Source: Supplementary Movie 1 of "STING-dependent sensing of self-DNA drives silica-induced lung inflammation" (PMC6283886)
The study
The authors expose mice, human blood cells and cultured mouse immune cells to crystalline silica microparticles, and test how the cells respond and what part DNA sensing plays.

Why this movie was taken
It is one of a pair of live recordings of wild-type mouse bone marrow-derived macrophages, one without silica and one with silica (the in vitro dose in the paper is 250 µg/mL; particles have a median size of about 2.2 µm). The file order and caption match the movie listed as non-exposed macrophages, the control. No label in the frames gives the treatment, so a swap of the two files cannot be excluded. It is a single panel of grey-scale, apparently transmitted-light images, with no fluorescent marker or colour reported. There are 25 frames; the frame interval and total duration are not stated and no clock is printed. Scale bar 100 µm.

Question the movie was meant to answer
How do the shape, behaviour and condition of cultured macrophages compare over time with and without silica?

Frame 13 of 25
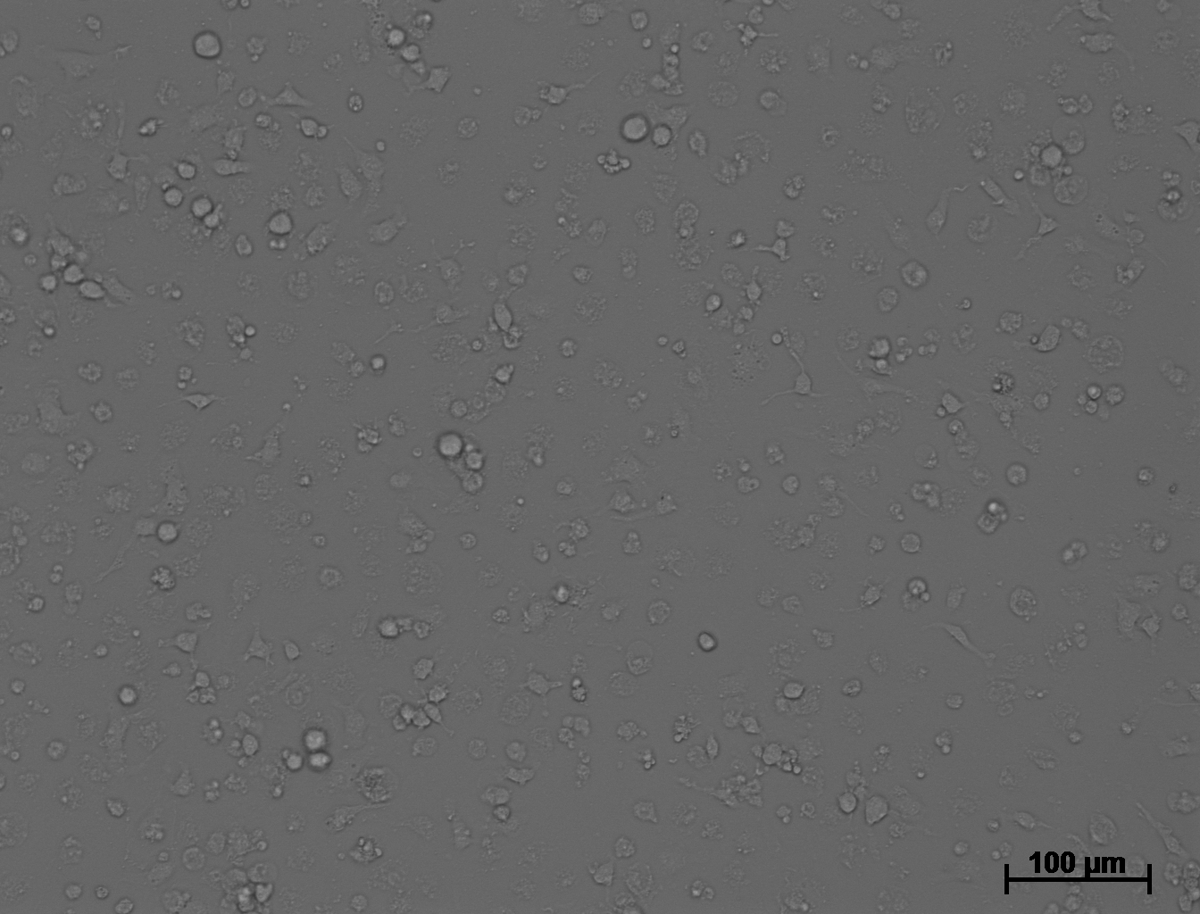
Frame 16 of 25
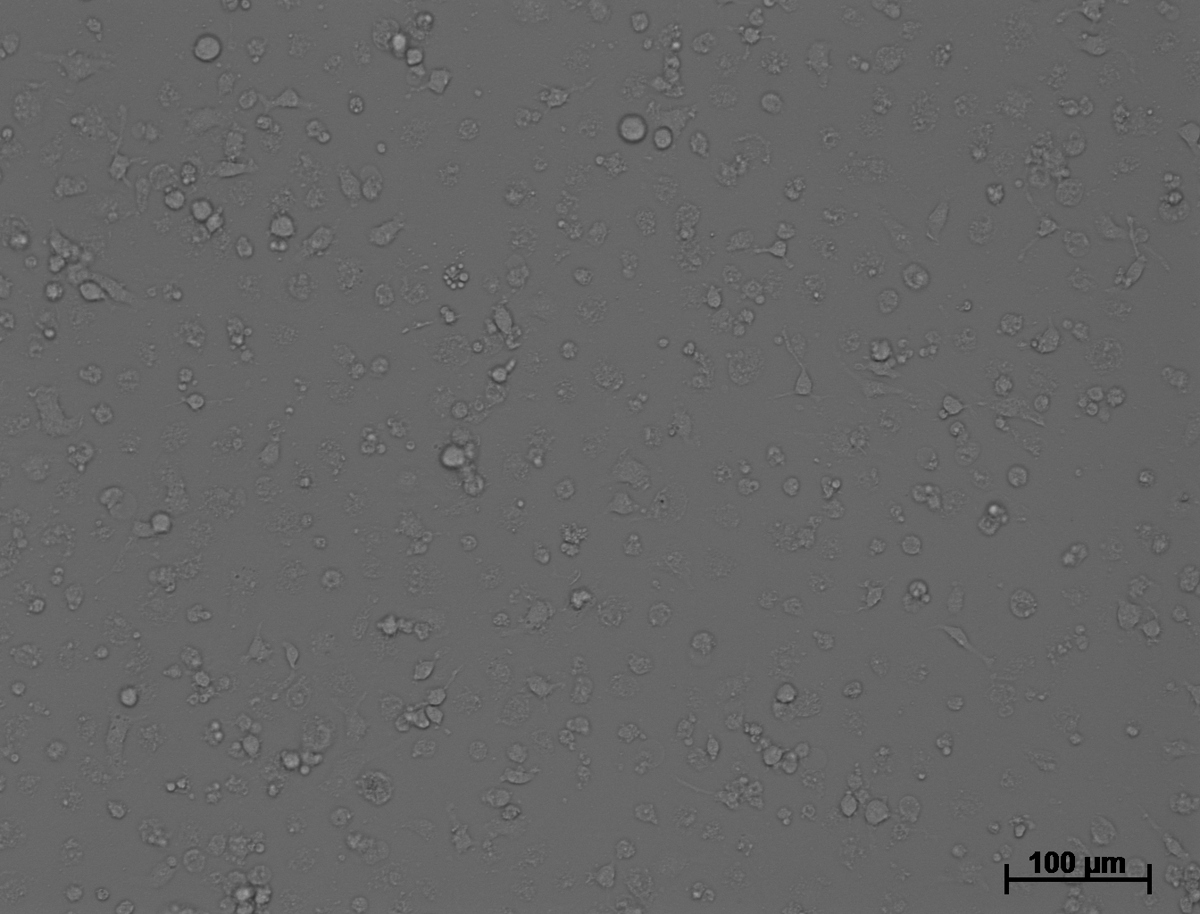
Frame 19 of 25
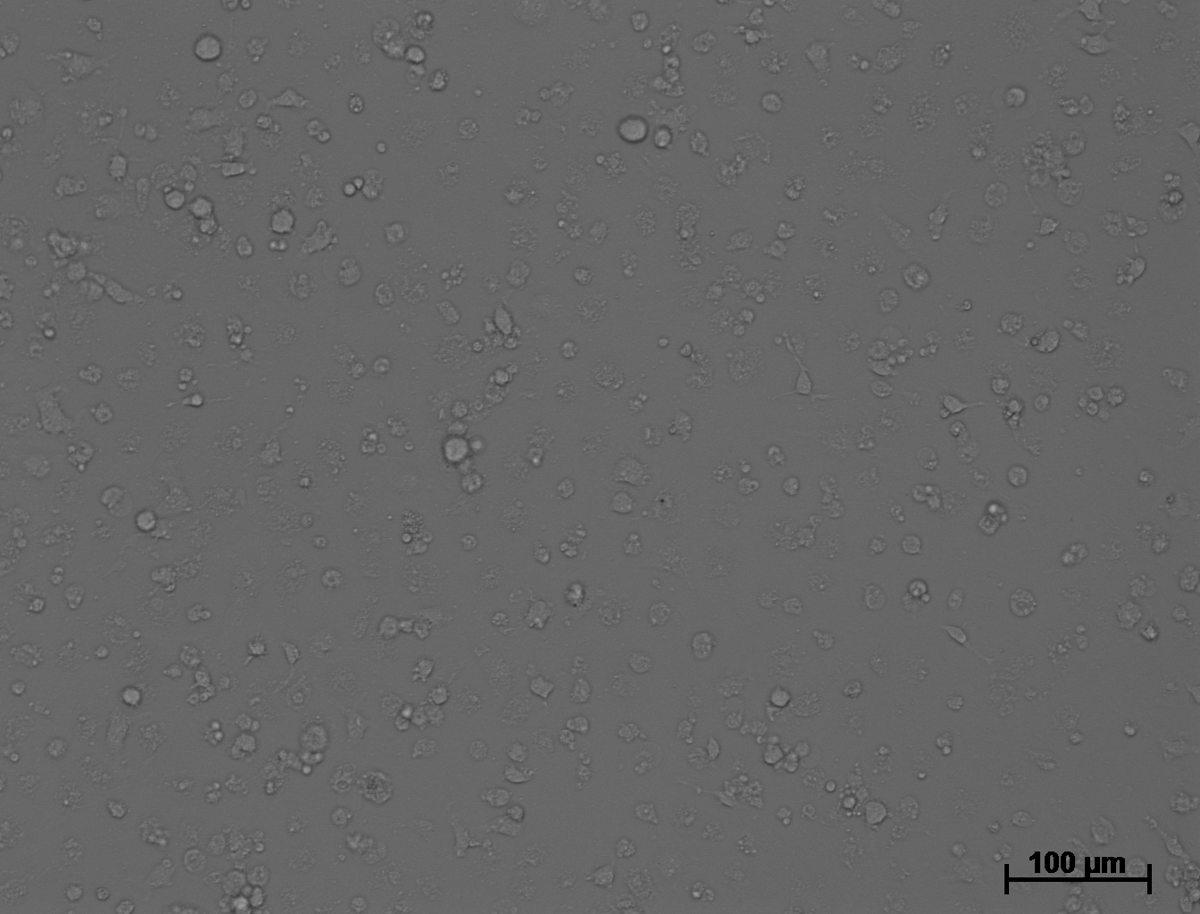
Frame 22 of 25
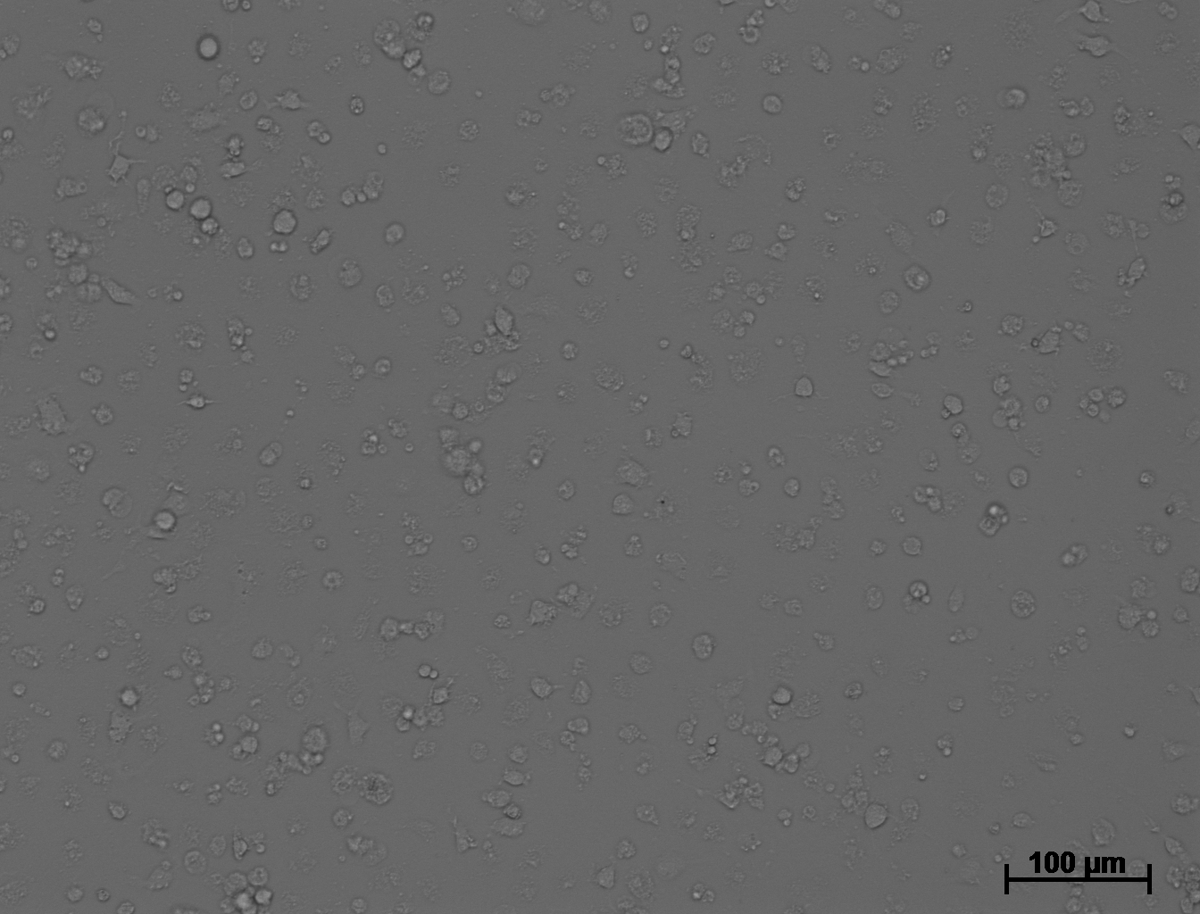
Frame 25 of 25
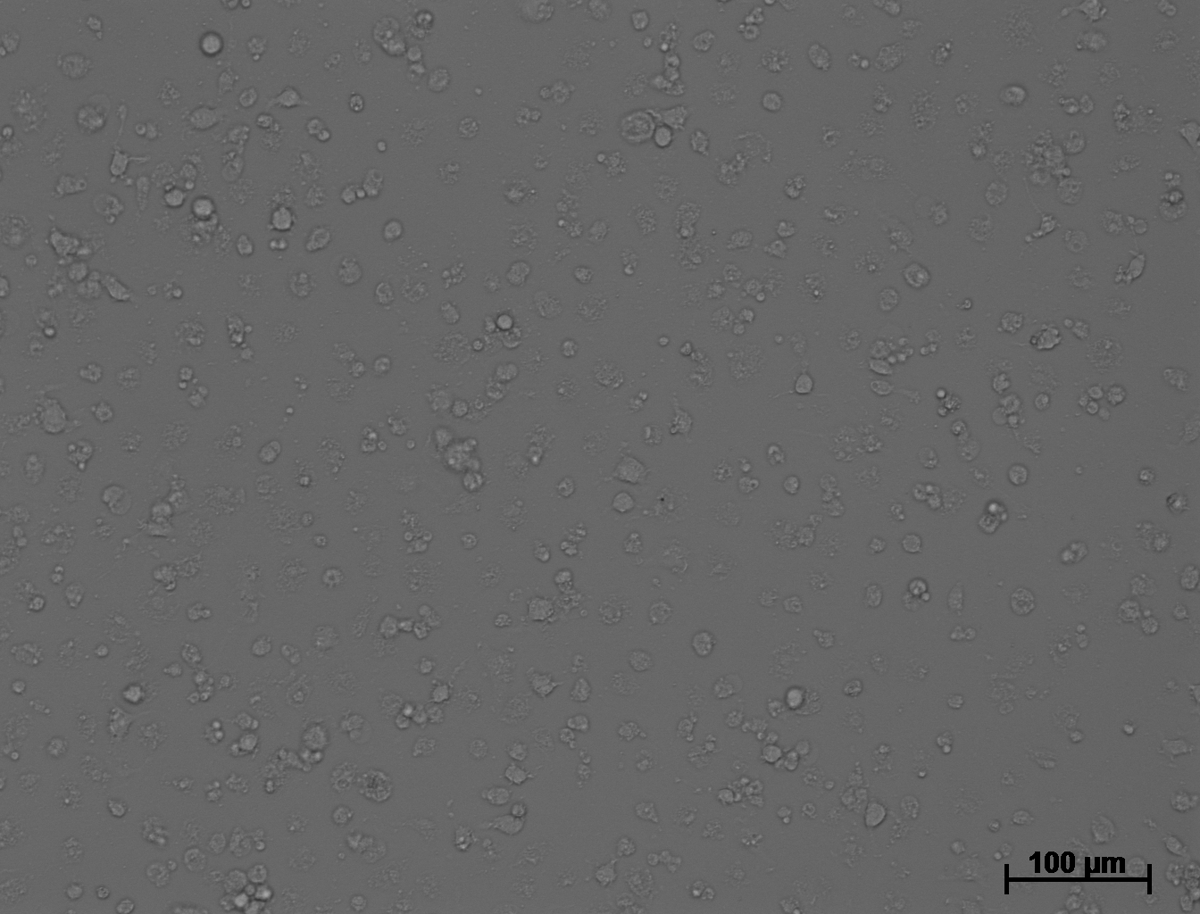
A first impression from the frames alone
Beading and pale swelling can follow each other in one cell, so the two apparent death modes may be stages of one process. The notes treat fragmentation into beads and turning pale and granular as two ways of dying. Cell (a) is round and refractile at frame 12, coarsely beaded at 13-14, then a pale granular patch in the same place from 15. Cell (b) shrinks to a spiky body at 19, is beaded at 20, and from 21 a pale, rounder granular body lies there. Cell (c) turns irregular at 24, then pale and lobed at 25. Apoptotic cells left uncleared in vitro are known to lose membrane integrity later (secondary necrosis, in some cells through gasdermin E). My inference is that much of the lytic-looking death here is an end stage of apoptosis. That would change how an unexposed baseline of released DNA is interpreted.

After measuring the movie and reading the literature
Some dying macrophages bead up, then turn pale
In a movie of untreated mouse macrophages, 10 of 37 sampled dying cells broke into bright beads and then became a pale, motionless remnant in the same place, so the two appearances can be stages of one death, but 19 of 37 went pale with no earlier stage caught.

What no test here can reach comes first: there is no membrane dye and no caspase reporter, so 'apoptosis', 'rupture' and 'gasdermin E' are untested, and the silica movie cannot serve as a comparison because particles mask the cells.

What is seen is an order of shapes. Cell (a) is round until frame 12, beaded at 13, lobed at 14 and pale from 15. Cell (b) pulls in its processes at 19, is beaded at 20 and is a pale body with a clear dome from 21; its neighbour follows one frame later. Cell (c) fits, but rests on two frames. After paling, the patch around (a) hardly changes (correlation 0.94-1.00). A hidden second cell is unlikely, since isolated cells such as (b) and #87 have blank ground around them at the beaded frame.

Counted from inert remnants backwards, 37 scorable cells gave 10 beaded, 8 contracted and 19 with neither. An automatic contrast peak preceded inertness in 22% of 169 bodies, against 7% with shuffled times. A second census gave 29 beaded, 14 contracted and 10 direct of 53, but it favours bright intermediates. So beading and paling are stages of one death in some cells. Half show no first stage, through missed short events or a second route; the movie cannot say which. Swelling is visible in chosen crops, but the automatic area measure shows no growth.

Secondary necrosis is a reasonable reading of the beaded cells, because mouse bone marrow macrophages bleb and then balloon after apoptotic triggers. Against it, lytic deaths also bleb, and unstimulated cells in Fig. 5e show no visible cleaved caspase 3, in a separate sample. The role of gasdermin E is disputed.

The inert share of textured area rises from 3% to 76%, although some still living cells count as inert. The paper's unstimulated macrophages are about 10% or 3% double-positive. The filmed control may therefore not represent the culture behind the baseline DNA value; imaging or medium stress is an untested possibility.

The paper does not describe this order or the control's deaths. A referee raised secondary necrosis for silica-exposed cells only. This is known biology, seen in one field of one movie.

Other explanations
1. A different cell beneath the beads. Against: ground around (b) and #87 is blank at the beaded frame and the pale body then forms at the same centre. The automatic blank-ring test gave no ring in 4 of 5 cells; in the fifth, #62, texture rose from 1.25 to 3.97. For (a) an older remnant touches it but is visible separately. About 0.03 as a general explanation.
2. Primary lytic death with blebs, such as necroptosis. For: lytic deaths also bleb, and paling takes one frame. Against: shrinkage first; no visible phospho-MLKL or cleaved gasdermin D in the unstimulated lane (other sample). About 0.3 for beaded cells.
3. Two separate routes. For: 19 of 37 direct, for example P21, P59, P139, P151. Not separable from undersampling, since most beaded stages last one or two frames and the interval is unknown. About 0.5; compatible with the best explanation for the beaded cells.
4. Focus change or detachment. Against: the remnant stays and is unchanged for many frames. About 0.03.
5. As the cause of death: imaging stress or culture conditions. For: inert share of textured area 3% to 76%, while flow cytometry gives about 10% or 3% double-positive unstimulated macrophages. Untested; about 0.6 that it contributes. It does not compete with the sequence.

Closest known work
Nearest: PMC5216131 (passages opened). Mouse bone marrow macrophages given etoposide or VSV bleb, then swell and balloon, called secondary necrosis and dependent on DFNA5/gasdermin E, with time-lapse. Same cell type and order. Differs: a trigger, genetics and lysis assays. Left as new here: only that the order appears in an untreated control, with a rough frequency (10 of 37 beaded, 8 contracted, 19 neither).
PMC6797504 (opened): drug-treated mouse macrophages round, shrink, fragment and take up PI, partly through caspase 3 and gasdermin E.
PMC6505044 (opened): gasdermin E speeds lysis after blebbing; its role in bone marrow macrophages is called controversial.
PMC6288192 (opened) and PMC12697764 (opened): secondary necrosis without gasdermin E in other cells.
PMC6994697 (opened): label-free imaging; blebbing cells later rupture, and lytic deaths also bleb.
PMC7573148 (opened): silica and macrophages; blebbing and swelling described as two routes; uncleared cells enter secondary necrosis.
PMC4082241 (opened): M-CSF withdrawal makes these macrophages Annexin V positive, without a significant PI rise at 24 h.

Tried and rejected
Automatic area measure of swelling: no growth, mostly shrinkage; crops judged by eye show wider bodies or domes in chosen cells. Blank-ring test: empty in 4 of 5. First census dropped as a rate because it selects bright intermediates. Sites excluded as live, old or fragmentary: 18 of 71 and 11 of 48. Inert share is not a death count: still living cells can be included (P2, P72). Silica movie: nothing scorable.

